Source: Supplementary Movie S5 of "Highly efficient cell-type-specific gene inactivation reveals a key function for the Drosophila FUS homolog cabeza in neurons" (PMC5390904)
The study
The authors built Drosophila strains in which the gene caz (cabeza, the fly homolog of human FUS, a gene implicated in ALS) is flanked by recombination sites, so that it can be cut out in a chosen cell type. They test how well this works and what it does to the animals.

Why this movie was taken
It films the stage of eclosion (the adult leaving the pupal case) in the genotype printed in the frames, cazFRT, elav-GAL4>UAS-FLP. Here elav-GAL4 drives FLP recombinase in neurons, to excise the FRT-flanked caz gene there. Other movies show wild type, caz2 mutant and elav-GAL4>UAS-FLP control flies. This is an ordinary colour view with no fluorescent marker. Eight pupae lie on a dark background in two rows of four; the caption speaks of one fly, and it is not stated whether all eight have the printed genotype. Playback is 8x sped up; no clock or scale bar is given, and many frames are repeats.

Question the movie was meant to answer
What do animals of this genotype do at the time of eclosion, and how far does eclosion proceed?

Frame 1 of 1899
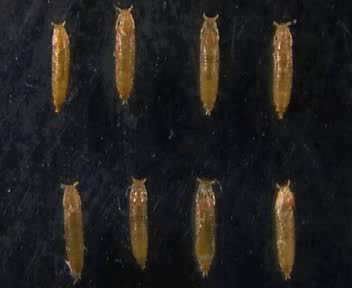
Eight Drosophila pupae lie in their pupal cases, the hardened larval cuticle inside which each adult has been built. The paired anterior spiracles mark the head end and the posterior spiracles the tail. In normal flies, a circadian-gated endocrine cascade, including ecdysis-triggering hormone, eclosion hormone and CCAP neurons, starts the eclosion motor programme. Rhythmic contraction of thoracic muscles expands the ptilinum, a haemolymph-filled sac in the front of the head, which forces open the operculum. Coordinated waves of abdominal contraction then carry the fly out [PMC7225733], helped by the legs as they come free. Success therefore needs neurons that command the programme and motor neurons that drive muscle hard enough.

The experiment probes whether neurons need Caz for this: elav-GAL4 drives FLP to excise caz there. If excision is as selective as intended, muscle keeps its own caz gene. Muscle need not be normal, though: in other work with this genotype, neuronal excision also lowered the number of dorsal abdominal muscles [PMC7190187].

At this moment no fly has emerged and every case looks closed. Pigmented eyes show through several cases, so these animals have built an adult head and are probably pharate adults. In the last pupa of the lower row the eyes lie close to the operculum, whereas its neighbour's head sits further back behind a clear space, so the former may be nearer to emerging. A single frame cannot show whether any is moving.

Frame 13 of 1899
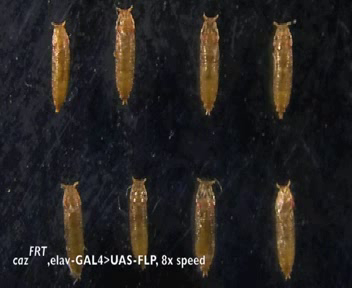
No pupa has begun to push its way out in this short interval: every operculum stays shut, and no head or body shifts clearly within its case. The interval probably covers only seconds of real time, even at 8x. Ptilinum inflation and abdominal contractions come in bouts, so this stillness cannot separate animals waiting for the hormonal trigger from animals whose Caz-depleted neurons cannot drive the programme.

As compression blur clears, pigmented eyes stand out at the sides of the head in several animals, which strengthens the reading that these are pharate adults. Eye development has therefore gone far in them despite the intended neuronal excision of caz, though pigment says nothing about whether their motor circuits work. In the last pupa of the lower row, the pigment is now sharp mainly along one flank. That is the same eye seen more clearly, not a head movement, and its forward position remains only a weak hint that this fly is nearer to emerging.

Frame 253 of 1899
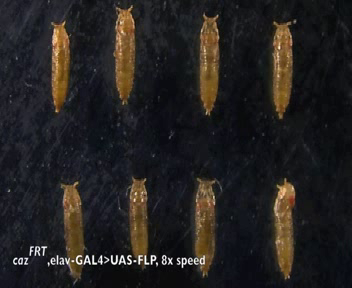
The last fly in the lower row has started eclosion: it is forcing the front of its case open. A pale, rounded swelling, probably the inflated ptilinum with the front of the head, bulges past one side of the case tip. It tilts the nearby anterior spiracle inward, as expected if the operculum is being pushed aside, and one eye now shows clearly at the opening.

The push comes in pulses. The first bulge appears soon after the film starts, and it subsides about four times, roughly every 50 frames, with the spiracle swinging back towards its resting pose at first. The later bulges are larger and recoil less. Such repeated pressure pulses fit rhythmic contraction of thoracic muscles driving haemolymph into the head, as known from other work [PMC7225733], although the muscles are not seen here. If this fly has the printed genotype, neuronal caz excision has not prevented the programme from starting or muscles from generating opening force. It does not show that the fly can finish, since most of the body remains inside.

The other seven cases stay closed. This fly's forward eye was a useful hint that it was the nearest to emerging.

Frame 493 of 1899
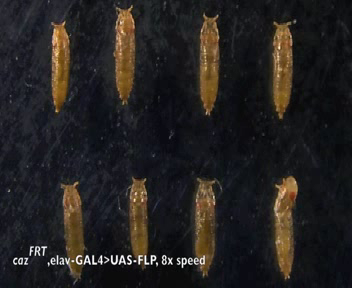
The emerging fly is widening its exit and moving its head out, slowly but steadily, through repeated pressure pulses. The pale dome narrows and refills roughly every 45 frames, and from about a third of the way through the interval the near eye creeps forward from one pulse to the next. By the end the dome has risen past the anterior spiracles, which are pushed further aside with the operculum flap. Because the eye moves forward with the dome and is sharply exposed at the opening, the head itself is advancing rather than only the ptilinum swelling. Abdominal contractions probably supply the forward push, though none can be resolved here.

If this fly carries the printed genotype, its neurons can still sustain the effort beyond the first opening of the case. The thorax, the widest part to free, is still largely inside, so weak motor output could yet stall it. The pace is slow by the standard of the paper's driver-only control, which goes from first bulge to full exit within about 15 seconds of real time. The other seven animals remain enclosed, with no clear advance.

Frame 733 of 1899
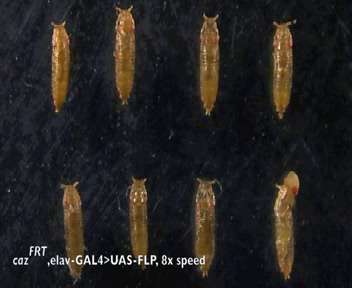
The emerging fly keeps advancing through repeated pressure cycles, holding its ground when the pressure drops. Its pale dome shrinks and refills about seven times, roughly every 35 frames, which is a quicker rhythm than before. At most of the collapses the head leans outward and pigment of what is probably the second eye appears on its far side; when the dome refills, as now, that eye is largely hidden again. This supports the dome being mainly inflated ptilinum, filled and partly emptied as haemolymph moves in and out of the head, although turning of the head also affects which eye shows.

The near eye moves only a fraction of a case width, but it does not slip back when the dome shrinks. Within the case, the rear edge of the body's contents shifts forward by about a tenth of the case length, so the trunk is travelling too. Something is holding the body between pushes, probably legs or abdomen braced against the case. If the fly has the printed genotype, its neurons still produce this rhythm and some useful thrust. The thorax remains largely enclosed, and none of the other seven animals has opened its case.

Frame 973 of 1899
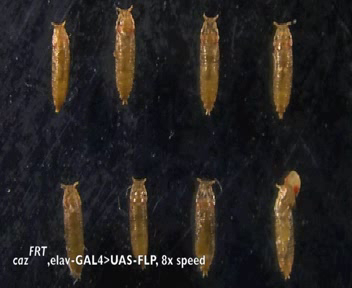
The emerging fly runs about seven more pressure cycles, but little of them becomes forward travel. Each time the dome stays tall, then shrinks while the head swings out to the side, exposing the far eye and a projection that is probably the second anterior spiracle; the dome then lengthens again. The cycles are regular, about one every 34 frames, or some 10 seconds of real time if playback is at an ordinary 24 to 30 frames per second. Over all of them the dome tip and near eye gain only a sliver, and the body inside the case shifts much less than in the preceding interval.

Both eyes flank the dome at each collapse. That fits a ptilinum, which everts from the front of the head between the eyes, and the wide swings suggest that the head has come freer.

The neuromuscular system therefore still drives a steady rhythm, but the thorax remains mostly enclosed. Either the push that should move the body is too weak or the narrow opening resists it. The other seven cases remain closed.

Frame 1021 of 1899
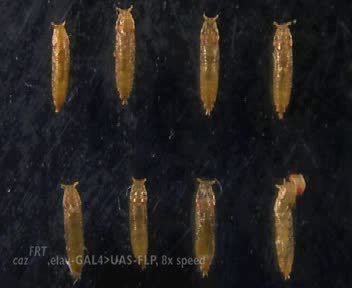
The emerging fly completes another pump-and-release cycle with almost no net advance. Its dome collapses early, refills for most of the interval, then collapses again at the end. Both times the head swings away from the case as the dome shrinks, exposing both eyes with a flattened pale face between them. This strengthens the reading that the dome is mostly ptilinum, which empties back into the head when haemolymph pressure falls.

The current pose looks like progress, but the eyes sit almost where they did at the earlier collapse, so the thorax has hardly moved. The head is now largely outside, while the body is still gripped by the case. If this fly has the printed genotype, its neurons still drive the rhythm, but the pumping is not turning into travel. Weak abdominal or leg thrust, or a sideways exit that wastes force, could both explain this. The other seven cases remain closed.

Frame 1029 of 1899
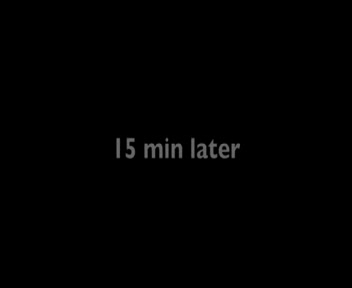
No animal is visible at this moment: filming breaks off and a title announces a jump of 15 minutes, so nothing can be said about what the flies did in between. When last seen, the emerging fly had its head out and its ptilinum collapsed, but its thorax was still gripped by the case, and the other seven cases were shut.

The gap is a useful test of the stall. In the paper's control movies, one driver-only fly goes from first bulge to full exit in about 15 seconds and one wild-type fly in under two minutes, so 15 minutes should be ample for a fly that can turn its pumping into travel. If this one is still trapped when the view returns, a weak or failing motor output becomes more likely, although a mechanical snag would remain possible. If it is free, the slow cycles were only a delay.

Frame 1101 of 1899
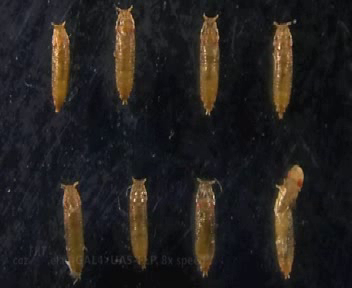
The emerging fly has gained ground during the 15-minute gap but is still not free. Its head and what is probably the front of the thorax now lean out past the pushed-aside front of the case, while the abdomen remains inside. The rear of the case looks paler and clearer than the full cases beside it, which would fit a body that has shifted forward. The swollen dome beyond the eyes suggests that the ptilinum is filled again, so the fly can still raise haemolymph pressure, though one view cannot show whether it is pumping now.

My test allowed only for trapped or free, and this result lies between: pushes do become travel, but very slowly. If this fly has the printed genotype, that fits neurons that can run the programme but drive muscle weakly. A snag at the sideways exit, or exhaustion, remains possible. The other seven flies are still enclosed.

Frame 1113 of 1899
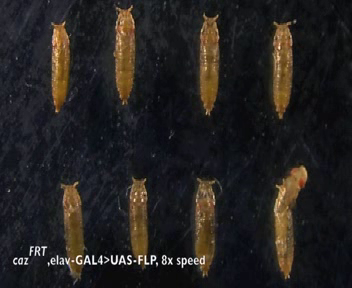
The emerging fly is still alive and working after the 15-minute gap: its head swings further out to the side while the dome beyond the eyes shrinks, bringing the far eye into clearer view. This repeats the pairing of head swing and dome shrinkage seen before the gap, so the ptilinum is probably emptying partly as haemolymph pressure falls, although head rotation alone could hide some of the dome. The change takes only seconds of real time, and it settles what the previous single view could not: the fly is still moving its head, so it had not simply stopped or died in the exit.

The body does not follow. The neck and probable front of the thorax leave the case at almost the same place, so this movement bends the fly without pulling it out. If it has the printed genotype, its neurons still drive movement, but thrust from abdomen or legs is too weak, or the case grips too firmly, for this movement to free it. The other seven flies remain enclosed.

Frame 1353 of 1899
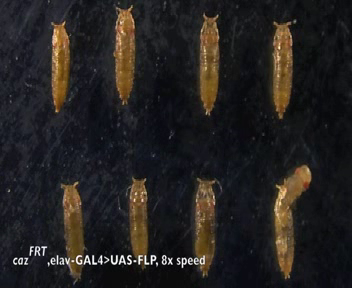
The trapped fly runs about seven more pressure cycles, at first without gain and then with a slow pull outward, so its effort still produces travel. Every 30 frames or so the head straightens towards the case axis as the dome beyond the eyes lengthens, probably as haemolymph refills the ptilinum, and then swings outward as the dome shrinks and the far eye shows. For most of the interval each cycle ends almost where it began. In roughly the last quarter the swings carry further, and the pale neck and probable front of the thorax between case and eyes become longer.

Inside the case, the rear edge of the body's contents moves forward in the same late stretch, by about a tenth of the case length, so bending alone does not explain the gain. No clear abdominal wave can be followed, and most of the body stays inside. If this fly has the printed genotype, its motor circuits still sustain the rhythm, with poor yield for most cycles; weak thrust, fatigue and a gripping case all remain possible. The other seven cases are still closed.

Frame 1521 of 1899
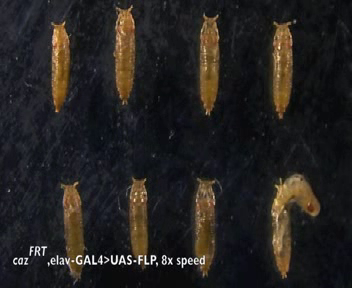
The trapped fly is now turning its effort into real travel and has pulled much more of its body out of the case. It advances without a pause: the head keeps swinging in and out, now more often, and the trunk between case and eyes lengthens through these swings while the contents of the case move forward and leave it paler and emptier. A pale, slender strip comes into view along the outer side of the bend, with the dark background showing through the gap between it and the body; it is probably a folded wing whose tip is still tucked in the case. Travel is fastest in the last part. There the trunk arches over, and the head twice droops towards the tail, with a partial lift between, so the present drooped pose is partly one phase of a swing.

Bending alone would not lengthen the exposed body or clear the case this much. The thorax, the widest part, has probably now passed the opening, which would lower resistance and explain the acceleration. This weakens my idea that thrust was simply too weak to free it; slow, inefficient output or a temporary snag fits better. The rear of the abdomen is still inside the front of the case, and no leg is clearly seen pulling. The other seven cases remain closed.

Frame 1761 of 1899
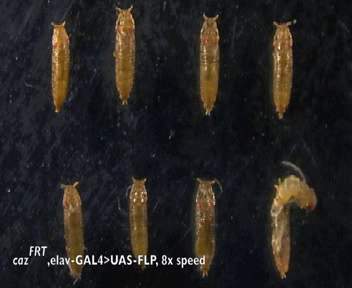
The fly has freed its thorax and much of its abdomen, but then stalls with the abdominal tip apparently still held in the front of the case, the rest of which is now empty. Pale, bulging segments separated by furrows form the bend just outside the opening, so this stretch is abdomen. Early on, a slender pale strip lies back along the bend toward the case. Its tip then springs free while its base stays near the thorax, and afterwards it mainly swings along with the thorax. It is probably a folded, unexpanded wing, although a leg or a shred of pupal cuticle is possible.

Thin, mobile processes also flick out briefly and repeatedly, some beyond the thorax on the outer side of the bend and later some beneath the drooping head. Several bend as if jointed, so these are almost certainly legs, free of the case and moving. They sweep through open space and none clearly grips. The head keeps lifting and drooping, but after the first step this brings almost no travel, so the thorax was not the last obstacle. In the driver-only control, the freed legs spread out and the abdomen follows within a few seconds. If the genotype is as printed, weak or poorly coordinated leg or abdominal output fits, as does a snagged abdomen. The other seven cases remain closed.

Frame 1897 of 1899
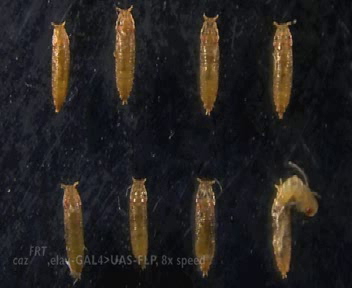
The fly ends the film still caught by the rear of its abdomen: it keeps moving, but gains no clear further length. Its head droops and lifts several more times, and the eye turns between the lower edge of the head and the side facing us, so the front of the body is twisting back and forth. The bulging abdominal segments stay at the case opening throughout.

Slender processes keep flicking out, first beneath the drooping head beside the emptied case and later on the far side near the thorax, where one bends sharply as a jointed leg would. These are almost certainly legs. They are free and moving but seem to sweep through open space rather than pull on the case. The curved strip mainly swings with the thorax instead of flicking as they do, so a folded wing remains the likelier reading, though a leg cannot be excluded.

If this fly has the printed genotype, neuronal caz excision allowed eclosion to start and the thorax to emerge, but exit remained incomplete on film. Weak or poorly coordinated motor output would fit, but a snag remains possible. The other seven cases never opened on film, which may simply reflect younger animals.

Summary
Eclosion needs neurons that start a hormone-gated motor programme, thoracic muscles that inflate the ptilinum to open the case, and abdominal waves that carry the body out [PMC7225733]. All eight flies began enclosed (frames 1–13), several with pigmented eyes. Timing is by frame number because there is no clock. One fly began pulsed pushes soon after the start and was forcing its case open beside the operculum by frame 253. Its head and trunk then crept forward over many cycles of probable ptilinum filling and emptying (frames 253–733), but seven further cycles brought almost no travel (frames 733–973), nor did the next two (frame 1021). After a 15-minute gap (title at frame 1029) it was still trapped, with its head and probably the front of its thorax out (frame 1101), and still cycling (frame 1113). Travel resumed from about frame 1290 and accelerated to frame 1521, when the thorax had probably cleared the opening. Legs were flicking free from about frame 1557. By frame 1761 abdominal segments were outside and most of the case was empty, but the rear seemed held, and it stayed so to frame 1897. The other seven cases never opened.

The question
Partly. The fly that tried to eclose opened its case and freed its head (frames 253–1021). It was still trapped 15 minutes later (frames 1101–1353), then brought out its thorax and much of its abdomen (frames 1521–1761). It was moving but not free at the end (frame 1897). Eclosion was therefore started, slow and incomplete on film. The paper's controls behave differently: a driver-only fly goes from first bulge to full exit in about 15 seconds, and a wild-type fly in under two minutes. One of the caz2 flies stays caught, with head, thorax and waving legs out and abdomen held, which resembles the end state here. If the fly carries the printed genotype, neuronal caz excision leaves the start of the programme intact but impairs its completion. One fly cannot show how often this happens or whether it later escaped; a later study states that neuron-selective caz inactivation stops most flies from eclosing, with some escapers [PMC7190187]. The seven closed cases may simply hold younger animals.

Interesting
First, pumping and travel come apart. The head dome fills and empties about every 34 frames whether the body advances (frames 493–733) or hardly moves (frames 733–1021). Ptilinum pumping and exit use different muscles, and flies lacking brain eclosion hormone also inflate the ptilinum repeatedly yet fail to exit, without coordinated abdominal waves [PMC7225733]. Abdominal thrust may likewise be weak here, either because motor neurons drive it poorly or because neuronal caz loss leaves fewer dorsal abdominal muscles [PMC7190187]. I am sure of the cycles, but not of the cause. Calcium imaging of thoracic and abdominal muscles during eclosion, with fibre counts in the same animals, could separate these.

Second, the legs are free and moving from about frame 1557 but sweep through open space rather than gripping (frames 1557–1897). A caz2 fly does much the same, whereas the driver-only control is out a few seconds after its legs come free. Leg motor control may be impaired. Confidence is moderate that these are legs and low on whether they fail to pull. High-magnification filming, and caz excision restricted to leg motor neurons, could test it.

Third, the fly exits to one side, pushing the operculum flap and spiracle aside (frames 253–493), then bends over the edge. This looks wasteful, but a wild-type fly in the paper's control also exits sideways and gets free, so it does not explain the stall by itself. It might still trap a fly whose thrust is already weak. Removing the operculum before eclosion in mutants and controls would show whether exit then succeeds.

